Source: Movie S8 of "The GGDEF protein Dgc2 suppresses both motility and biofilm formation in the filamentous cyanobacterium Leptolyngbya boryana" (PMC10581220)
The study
The authors compare a laboratory wild-type strain with mutants in dgc2, a gene encoding a GGDEF-domain protein (the domain found in enzymes that make the signalling molecule c-di-GMP). They examine the behaviour of single filaments, colony patterns on agar, surface attachment and extracellular polysaccharide.

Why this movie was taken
It is part of the tests for extracellular polysaccharide. Filaments of the dgc2 deletion strain (Δdgc2) were grown on BG-11 agar for about a week, then a drop of 2% India ink with CaCl2 and Triton X-100 was put on the surface. India ink is a suspension of dark particles, used here to visualise extracellular polysaccharide or mucus. Single greyscale panel, inverted microscope (IX71), 100× objective. The printed clock runs from 00 m 00 s to 12 m 00 s over 145 frames, so about 5 s per frame. Scale bar 10 µm. The paper does not say how long after ink addition the clock starts.

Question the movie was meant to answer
Where, if anywhere, do ink particles collect relative to the filaments, and does this change over time?

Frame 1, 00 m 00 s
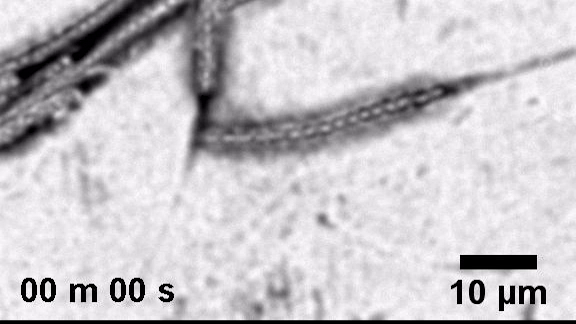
Leptolyngbya boryana grows as a filament, a single row of short cells joined end to end. In gliding filamentous cyanobacteria generally, cells secrete polysaccharide that coats the filament, sticks it to surfaces and neighbours, and can be left behind as a slime trail. Type IV pilus-like machinery is thought to drive gliding in several of them (in Phormidium, pil mutants lose gliding, PMC8794177). In many bacteria c-di-GMP shifts cells between moving and making matrix, so deleting dgc2, which encodes a putative c-di-GMP synthase, could alter either. The ink tests where this mutant's mucus lies: particles may be trapped by it, perhaps with Ca²⁺ bridging acidic sugars to carbon, or excluded as a clear capsule.

Ink already appears associated with the filaments. The free, curved filament, its cells visible as a beaded row, wears a diffuse dark sleeve 5-6 µm across overall, while the surrounding agar is mostly clear. The darkest deposits lie between bundled filaments and where the free filament meets the end of a neighbour, probably where mucus is pooled, though narrow gaps could also trap ink physically. The neighbour's end draws out into a dark tail that runs past this junction and fades on the agar, and a thin strand continues beyond the free filament's tapered far end; both are perhaps ink-marked slime trails or empty sheath. One frame cannot show whether the filaments glide or the ink is moving, and edge contrast may darken the borders.

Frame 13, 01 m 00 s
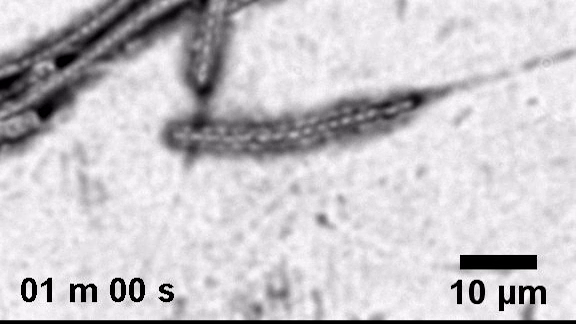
Two filaments of Δdgc2 are gliding along their own axes, so this mutant can still move in ink. Both ends of the free filament shift about 4 µm toward the bundle in a minute, while specks on the agar stay put, which argues against drift or fluid flow. A blunt filament at the bundle edge withdraws about 6 µm in roughly the same direction. The neighbouring filament's end recedes only about 1 µm.

The free filament keeps its ink sleeve as it moves, and its leading end emerges past that neighbour already rimmed with ink. The coat is therefore probably carried along, or re-formed from fresh mucus catching particles. In emerging, it glides across the dark tail that extended from the neighbour's end; the tail's far part stays in place and now shows as a small spur on the free filament's flank, so it is probably residue stuck to the agar. The stretch vacated by its rear is now occupied by the thin strand, strengthening the case for a slime trail or shed sheath. At the bundle edge, a dense ink plug keeps close to the withdrawing end, perhaps held by sticky mucus or drawn into the space it opens.

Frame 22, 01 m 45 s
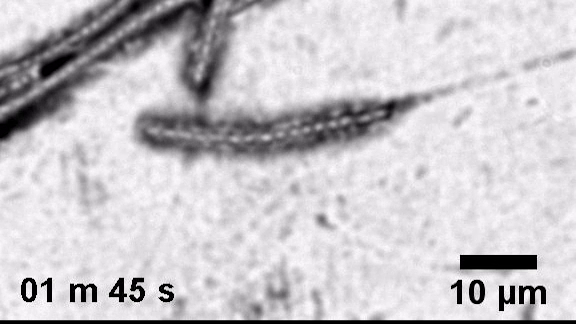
Filaments keep gliding, and at the bundle edge one leaves a broad ink-filled track. The blunt filament withdraws about 5-6 µm and is out of view by about 01 m 40 s, faster after the first 10 s or so. The ink patch behind it lengthens into a dense strip: one side follows the end while the outer fringe stays put. This corrects the earlier picture of a plug travelling with the end. A second deposit, deeper in the bundle, also lengthens by about 2 µm as a bright filament end beside it recedes. Both probably mark mucus left in vacated space, although ink-laden fluid drawn into the gap would look similar.

The free filament advances another 3.5 µm or so, both ends together, so it is translating rather than growing. Its leading end carries a thick, fuzzy coat into agar that was nearly ink-free, favouring mucus-bound ink moving with the cells. Its rear trails only a tapering tuft and thin strand, so most of the coat evidently stays with it.

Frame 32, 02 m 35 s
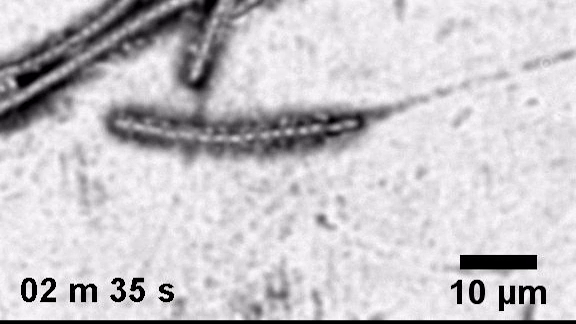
The free Δdgc2 filament keeps gliding steadily in the same direction, both ends advancing about 4 µm in 50 s. Its ink sleeve again spans most of its length, including a thick coat around the leading end, while the rear sheds only a tapering tuft that joins the growing strand. The small inky spur on its flank does not shift as the filament passes. It lies in line with the faint thread between the free filament and the neighbour's end, and both were there when that end tapered into a tail across this spot. They are therefore probably two pieces of one trail stuck to the agar along the neighbour's axis, which the free filament glides over, rather than part of its own coat.

The neighbour's end barely moves, by less than half a micrometre, while the cells behind it start to tilt.

Within the bundle, the black deposit moves about 3 µm behind the receding filament end, its rear closing up as it goes, while the strip at the bundle edge pales and thins but keeps its outer fringe. This weakens my reading of both as left-behind mucus: their dense cores probably include mobile ink, held by liquid or dragged by mucus.

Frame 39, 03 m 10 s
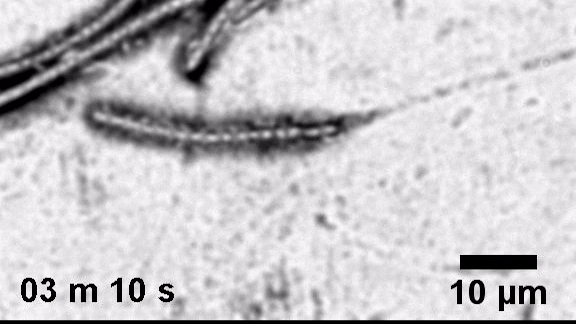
The free Δdgc2 filament keeps gliding at about 5 µm per minute, both ends advancing close to 3 µm, but its coat now looks less like a rigid sleeve travelling with the cells. The leading end stays capped with ink, whereas at the rear the cells withdraw from ink that lags behind, lengthening the tuft to roughly 5 µm. The cells probably slide partly through mucus stuck to the agar, collecting or secreting coat at the front and shedding it as a narrowing trail. The older residue it crosses, seen as the spur on its flank, stays where it was and is not swept along.

The neighbour's last cells recede about 1.5 µm and that filament bends, while a denser ink cap gathers at its tip, again suggesting mucus pulled along behind a retreating end.

In the bundle, the bright end leaves view with the black deposit still trailing it, and a smaller pocket darkens behind. The edge strip, paler earlier, is black again as its fringe fades, supporting mobile ink, although a focus shift could contribute.

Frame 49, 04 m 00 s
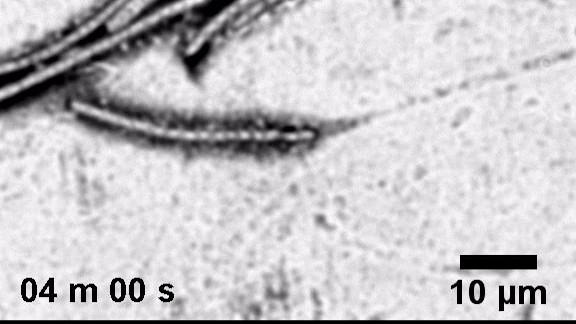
The free Δdgc2 filament keeps gliding but slows as it enters the ink fringe of the bundle. Both ends advance about 3 µm in 50 s, at about 4 µm per minute in the first 15 s and just under 3 µm per minute after that. The slowdown is probably drag or adhesion where the two mucus layers meet, though an ordinary fluctuation in gliding speed is possible.

At the front, the rounded ink cap narrows until the bright cells almost reach its edge, with only a small dark knot at the tip. Ink now bridges the tip and the bundle, suggesting merged mucus or pooled ink-bearing liquid. The tapering tuft still follows the rear, supporting sliding partly through the coat.

The neighbour's end recedes about 2 µm while the point of its black cap stays nearly in place, so ink now fills the vacated wedge. The thread between it and the free filament, which has stayed in one place on the agar, fades from view, perhaps because its ink disperses or is taken up by the passing coat.

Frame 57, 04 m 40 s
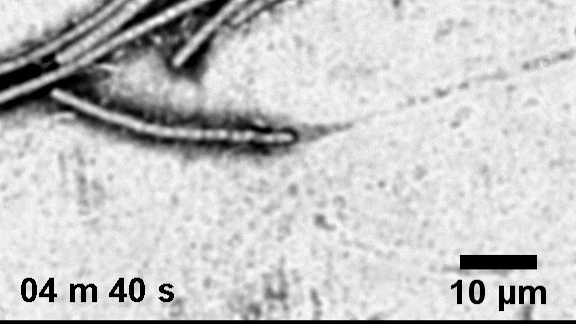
The neighbouring Δdgc2 filament has reversed. After receding over the previous minute and a half, its end pauses until about 04 m 20 s, then advances about 2 µm, so without dgc2 a filament can still switch gliding direction. It pushes into its own black cap rather than driving it ahead as a plug: the point blunts and ink lies along the flank and toward the bundle. The cap is therefore soft or fluid, probably loose mucus or ink-bearing liquid.

Deeper in the bundle, a filament end advances roughly 7 µm into the inky gap, occupying the space of the black deposit. It cannot be the end that left view earlier: that end trailed a filament leaving the field, whereas this one leads a second filament following in the same lane and direction. The black deposit was therefore the ink between two filaments moving one behind the other.

The free filament moves about 2.8 µm at both ends. Its speed, steady near 3 µm per minute, roughly triples for the last 10 s as its tip nears the bundle. This weakens my explanation of sustained drag where the mucus layers meet. Mucus coupling to the moving bundle might help pull it, but fluctuating motor activity is equally possible. Its rear tuft still follows.

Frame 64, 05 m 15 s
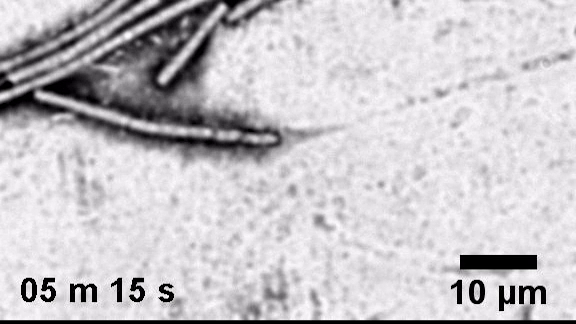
Filaments of Δdgc2 are converging, and their ink-bearing surroundings are starting to merge. The reversed neighbour advances about 3 µm, slowly for the first 10 s and then faster, and its axis swings slightly toward the free filament. Ink still hugs its tip and one flank, while the pale pocket between the neighbour, free filament and bundle steadily greys. The neighbour probably pushes or drags mucus and liquid into that space.

The free filament glides about 2 µm at a fairly even pace, so its earlier burst was short-lived, favouring fluctuating motor activity over sustained pulling by the bundle. Its tip turns to run more nearly alongside the bundle's outer filament, probably steered by contact or shared mucus. At the rear, the tuft stretches and pales, as expected if a limited amount of shed mucus is drawn out.

In the bundle, the advancing end covers almost 7 µm, several times the free filament's speed. The black deposit ahead shrinks from view as cells fill the gap, supporting displaceable ink rather than a fixed mass.

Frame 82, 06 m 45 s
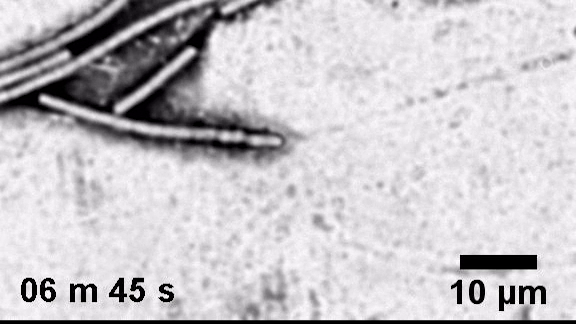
The free Δdgc2 filament reverses after meeting its neighbour. It glides another 2-3 µm toward the bundle until about 06 m 05 s, is still for no more than 5-10 s, then both ends move back about 3 µm. Contact may promote the switch, though a spontaneous reversal is possible. The neighbour, now seen to be only about 12 µm long, glides 7 µm, pivots and reaches the free filament's flank by about 06 m 00 s, then slows markedly, probably from obstruction or adhesion.

Dense ink fills the space behind the neighbour and between the free filament's now-trailing end and the bundle. Within the bundle, the rear of the filament seen advancing earlier comes into view and moves about 10 µm down the lane, and black ink fills the lane behind it. Such rapid filling again favours mobile ink in liquid or loose mucus.

The free filament's tuft shortens before the reversal, so it is partly drawn along rather than simply laid down, while the distant beaded strand stays fixed to the agar.

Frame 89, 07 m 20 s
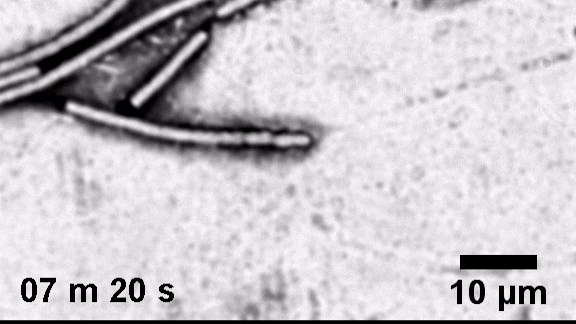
The neighbouring Δdgc2 filament reverses again, about 50 s after meeting the free filament. It sits still until about 06 m 50 s, then both its ends retreat about 2.5 µm toward the bundle while it pivots a few degrees. It frees itself with no visible bending of the free filament, so any adhesion at the contact was weak. Both partners have now reversed after touching, consistent with a contact response, though spontaneous switching remains possible. A dense ink plug grows in the space behind its departing end, probably loose mucus or inky liquid drawn in.

The free filament glides back steadily at about 6 µm per minute, both ends moving almost 4 µm. Its former rear tuft is compressed into a blunt cap, so coat material gathers at whichever end leads. The far strand stays fixed, and the tip seems to run slightly beside its old trail.

In the bundle, the withdrawing end recedes another 4-5 µm, and black ink fills its lane just as fast, again suggesting mobile ink.

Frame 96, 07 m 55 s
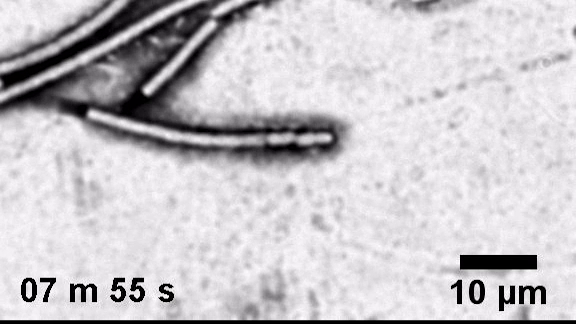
The neighbouring Δdgc2 filament's retreat stalls. Both ends move about 2 µm back toward the bundle, mostly by 07 m 40 s, then it sits still as its front end reaches the end of another filament at the bundle edge. End-to-end obstruction probably stops it, though a spontaneous pause is possible. Unlike in its earlier encounter, no reversal has followed yet, so contact does not trigger one at once.

The free filament keeps gliding away at about 5 µm per minute, both ends shifting nearly 3 µm. Its leading end keeps a rounded, fuzzy coat, but its path is diverging from the fixed old strand, so it is not simply following its former trail. Behind its rear, the ink lengthens into a tail, blackest beside the end cell and fading toward the bundle, as if loose mucus or inky liquid were being drawn out.

In the bundle, the withdrawing end recedes almost 5 µm, nearly leaving view, and ink again fills its lane without delay.

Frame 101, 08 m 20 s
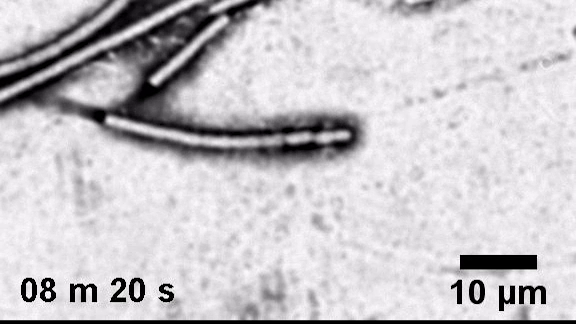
The neighbouring Δdgc2 filament gets past its obstruction by slipping alongside it. It barely moves until about 08 m 05 s, then both ends retreat about 1.5 µm and its front slides beside the end of the bundle-edge filament, which hardly shifts. Their coats therefore allow sliding, and this contact only delayed the neighbour without causing a reversal, which weakens contact as a sufficient trigger.

Ink keeps its place behind the departing end: a black wedge follows the neighbour's last cell while the bridge to the free filament thins and greys. The free filament glides on, both ends moving just over 2 µm (about 5-6 µm per minute). A compact black plug stays against its rear cell while the tail toward the bundle stretches and pales. Both patterns fit ink held at the pole by mucus or a liquid meniscus, with a limited supply drawn out behind. The leading end keeps its rounded, fuzzy coat.

In the bundle, the withdrawing end leaves view and its lane stays ink-filled.

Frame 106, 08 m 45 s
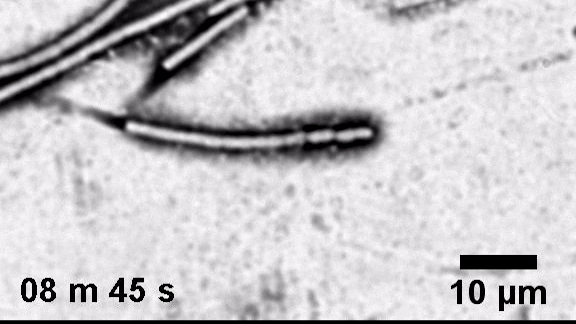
The neighbouring Δdgc2 filament is now gliding freely along the bundle-edge filament. Both its ends move almost 3 µm at a steady pace, about twice its previous advance, while the filament beside it stays put. Its earlier stall was therefore temporary, and coat-to-coat contact does not hold it back much, either because the mucus lubricates or because the contact is loose.

The free filament glides the opposite way at about 7 µm per minute, both ends shifting nearly 3 µm. The thick coat over its front cells moves with them, whereas its rear flanks are more thinly coated. The front half was already the more heavily coated on its outer flank while it trailed, before the reversal, so direction of travel alone does not explain the difference; the cells there probably secrete or hold more mucus.

As the two separate, the shared ink between them resolves into two tapering tails. Each keeps a black core against its departing end cell, while the patch bridging them shrinks and greys. Ink evidently follows the cells rather than staying in place, as expected for viscous mucus being drawn out, although a liquid meniscus pulled by the end cells would also taper this way.

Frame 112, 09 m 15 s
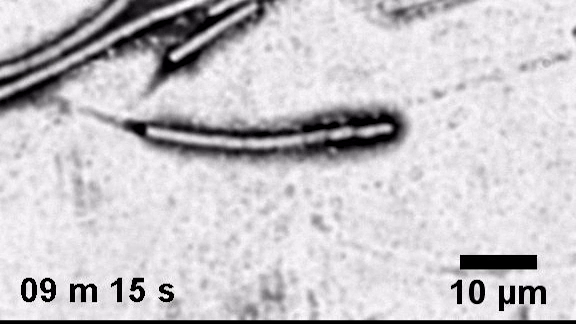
The last broad ink link between the two departing Δdgc2 filaments gives way. The neighbour's tail first thins where it meets the free filament's flank, then stops short of it in nearly clear agar as that filament slides out from beneath. The black core keeps close behind the neighbour's end cell, but the tail does not shrink back: its faint far end stays in place on the agar, so the tail remains about 8 µm long and pales outward. Some of the bridge therefore follows the cell, while the rest is left as a thread, as expected for mucus that is partly stuck to the surface. The free filament's own tail pales, leaving a faint patch fixed near the bundle.

The free filament keeps gliding at about 5 µm per minute, both ends moving some 2.7 µm. Its dense leading coat advances with the tip, but that zone's rear edge lags, and the black plug behind the last cell lengthens slightly. The cells therefore probably slip partly through their coat. Its tip now runs roughly parallel to the old strand, about 3 µm away, rather than diverging.

The neighbour slows to about half its previous pace and pivots a few degrees toward the bundle, perhaps aligned by contact or adhesive mucus.

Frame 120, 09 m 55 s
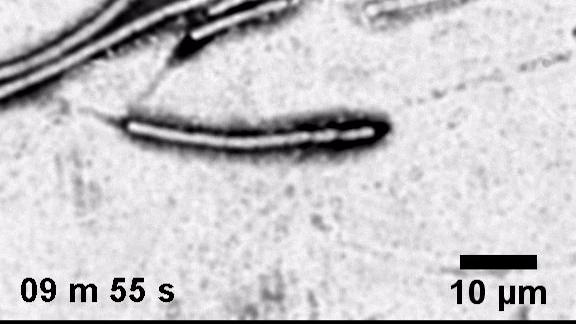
The free Δdgc2 filament reverses again, this time with no filament touching its leading end, so contact is not required for switching. It stays almost still until about 09 m 35 s, then both ends move back roughly 2.5 µm at about 7 µm per minute. Its cells push into the black plug behind them, whose point barely shifts, leaving only a thin rim around the new leading cell and more ink on its flanks. At the opposite pole the rounded cap lags and tapers. Ink shape therefore changes with gliding direction, as expected for soft, partly adhesive mucus, although a liquid meniscus could also deform this way.

The neighbour glides away steadily, about 4 µm at both ends, its axis swinging roughly 10°. Its black plug follows, but the faint thread behind it lengthens as it leaves while the far end stays in place near the free filament. Mucus anchored to the agar is probably being drawn out or laid down behind the end cell, with less and less ink along it.

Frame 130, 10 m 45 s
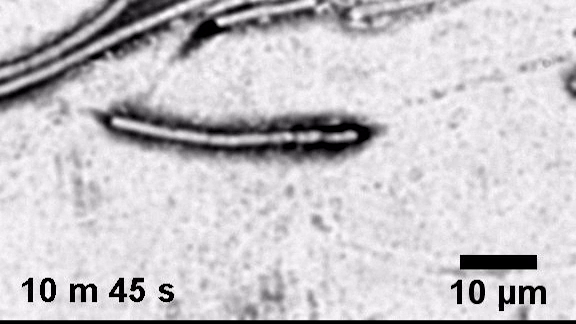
The free Δdgc2 filament keeps gliding back toward the bundle, but unevenly. Both ends move just over 2 µm, mostly in the first and last 10 s, with a near-stall between. Nothing touches its leading end, so fluctuating motor activity or patchy adhesion probably sets this rhythm. Its cells run forward into a nearly stationary ink point, and inky fuzz thickens on the flank behind the tip. At the rear, the rounded cap lags and sharpens into a tail, completing the reshaping begun at the reversal, as expected for soft mucus that cells slide through.

The neighbour glides away about 3.5 µm. Its black plug follows but stretches and greys at the far end, and the thread beyond fades in place while the free filament slides past it. This favours residue anchored to agar over a live tether.

A thinly inked filament ahead appears to approach the neighbour, and another ink-rimmed structure, probably a filament tip, enters view late. Ink coating therefore probably varies between filaments.

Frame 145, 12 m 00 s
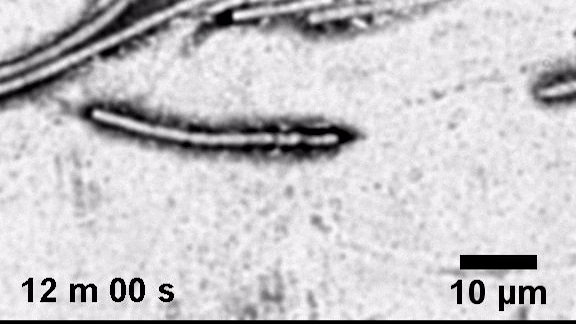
The free Δdgc2 filament glides 2.3 µm further toward the bundle until about 11 m 20 s, then almost stops without visibly touching another filament. During this run its rear ink plug sharpens from about 2 to over 3 µm long. It barely shortens during the 40 s stall, suggesting viscous or agar-anchored mucus, since freely flowing liquid should round up unless pinned. Its leading cells nearly reach the ink point ahead.

The neighbour withdraws about 3 µm, then seems to slip back about 1 µm in the last 10 s, perhaps starting a reversal. The approaching filament, thinly inked until now, slides alongside its far end, and dark ink gathers around its front and along their outer flank while its more distant cells stay pale. It probably picks up mucus or inky liquid from the neighbour where their coats meet.

The late arrival is now clearly a filament: it advances about 4.5 µm with a rounded, fuzzy ink coat. Without dgc2, filaments therefore still glide and carry ink-retaining material, probably polysaccharide, that reshapes with movement. Any difference from wild type needs the matching movie.

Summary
Each *Leptolyngbya boryana* filament is a row of cells that glides as a unit inside ink-retaining material, probably polysaccharide mucus. In this Δdgc2 movie, the free filament wears an ink sleeve from the first frame. It glides toward the bundle at roughly 3-5 µm per minute, with one faster burst of some 10 s, until about 06 m 05 s, both ends moving together, while a neighbour reverses (about 04 m 20 s) and pivots into its flank. After touching, the free filament reverses within about 10 s and returns at 5-7 µm per minute, and the neighbour has reversed by 07 m 20 s; they separate, drawing the ink between them into tapering tails (08 m 45 s). The free filament reverses again near 09 m 35 s without touching anything at its leading end, then nearly stalls after 11 m 20 s.

The coat mostly travels with the cells but changes shape: ink tends to round up at the leading end and taper at the rear. In the bundle, filaments pass along one lane in succession and ink quickly fills the space between them, so some is mobile. Thin threads stay where they were on the agar. The mucus is probably soft, partly anchored to agar and mixed with inky liquid.

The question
Ink collects close around the filaments, at their ends and in gaps between them, while open agar stays mostly clear. This is visible at 00 m 00 s and persists at 12 m 00 s. The distribution does change: caps and tails reshape with movement (03 m 10 s, 08 m 45 s, 12 m 00 s), ink pools where filaments converge (06 m 45 s), and the thin strand breaks into a beaded line that stays put. Over the first 6 minutes the flanks also blacken while the cells brighten; agar specks change sharpness too, so focus explains part of this.

The movie answers where and when clearly, but only partly shows that the ink marks polysaccharide, because liquid held by capillarity could collect similarly. Initial accumulation is not captured. There is no wild type with ink here, so no effect of dgc2 on mucus can be inferred. For motility there is a control: in the paper's Movie S1, without ink, wild-type and complemented filaments stay in place for 20 min, while Δdgc2 filaments glide, two of them at 20-30 µm per minute. Gliding here therefore fits the mutant; the slower pace could reflect the ink mixture or other conditions.

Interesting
1. The coat becomes unequal along the free filament. At first both halves are similar, but on the outer flank the half away from the bundle is thicker by 03 m 10 s, while trailing, and stays so at 06 m 45 s, 08 m 45 s and 12 m 00 s, despite reversals. This could mean uneven secretion or mucus accumulated at the rear and then retained. I am confident of the pattern, but not its cause. Lectin labelling with reversal tracking across many filaments would test it.

2. Reversal follows contact twice, but also occurs without visible contact, and the neighbour slips past another filament without reversing. The free filament turns within 10 s at the contact, but rests about 20 s before its solitary reversal. Contact may raise the chance of switching, but is not necessary or sufficient; in *Phormidium*, single filaments also move back and forth (PMC4284469). Confidence is low with so few events. Reversal rates in isolated and colliding filaments would test this, in Δdgc2 and in any wild-type filaments that move.

3. The free filament runs beside the old strand when it returns (about 3 µm away at 09 m 15 s), and earlier glides straight across another fixed trail, so such residue does not strictly guide it. Ink may alter trail properties, and guidance by other trails remains possible. I am fairly sure of the path. Tracking filaments on fluorescently labelled trails without ink would test guidance.

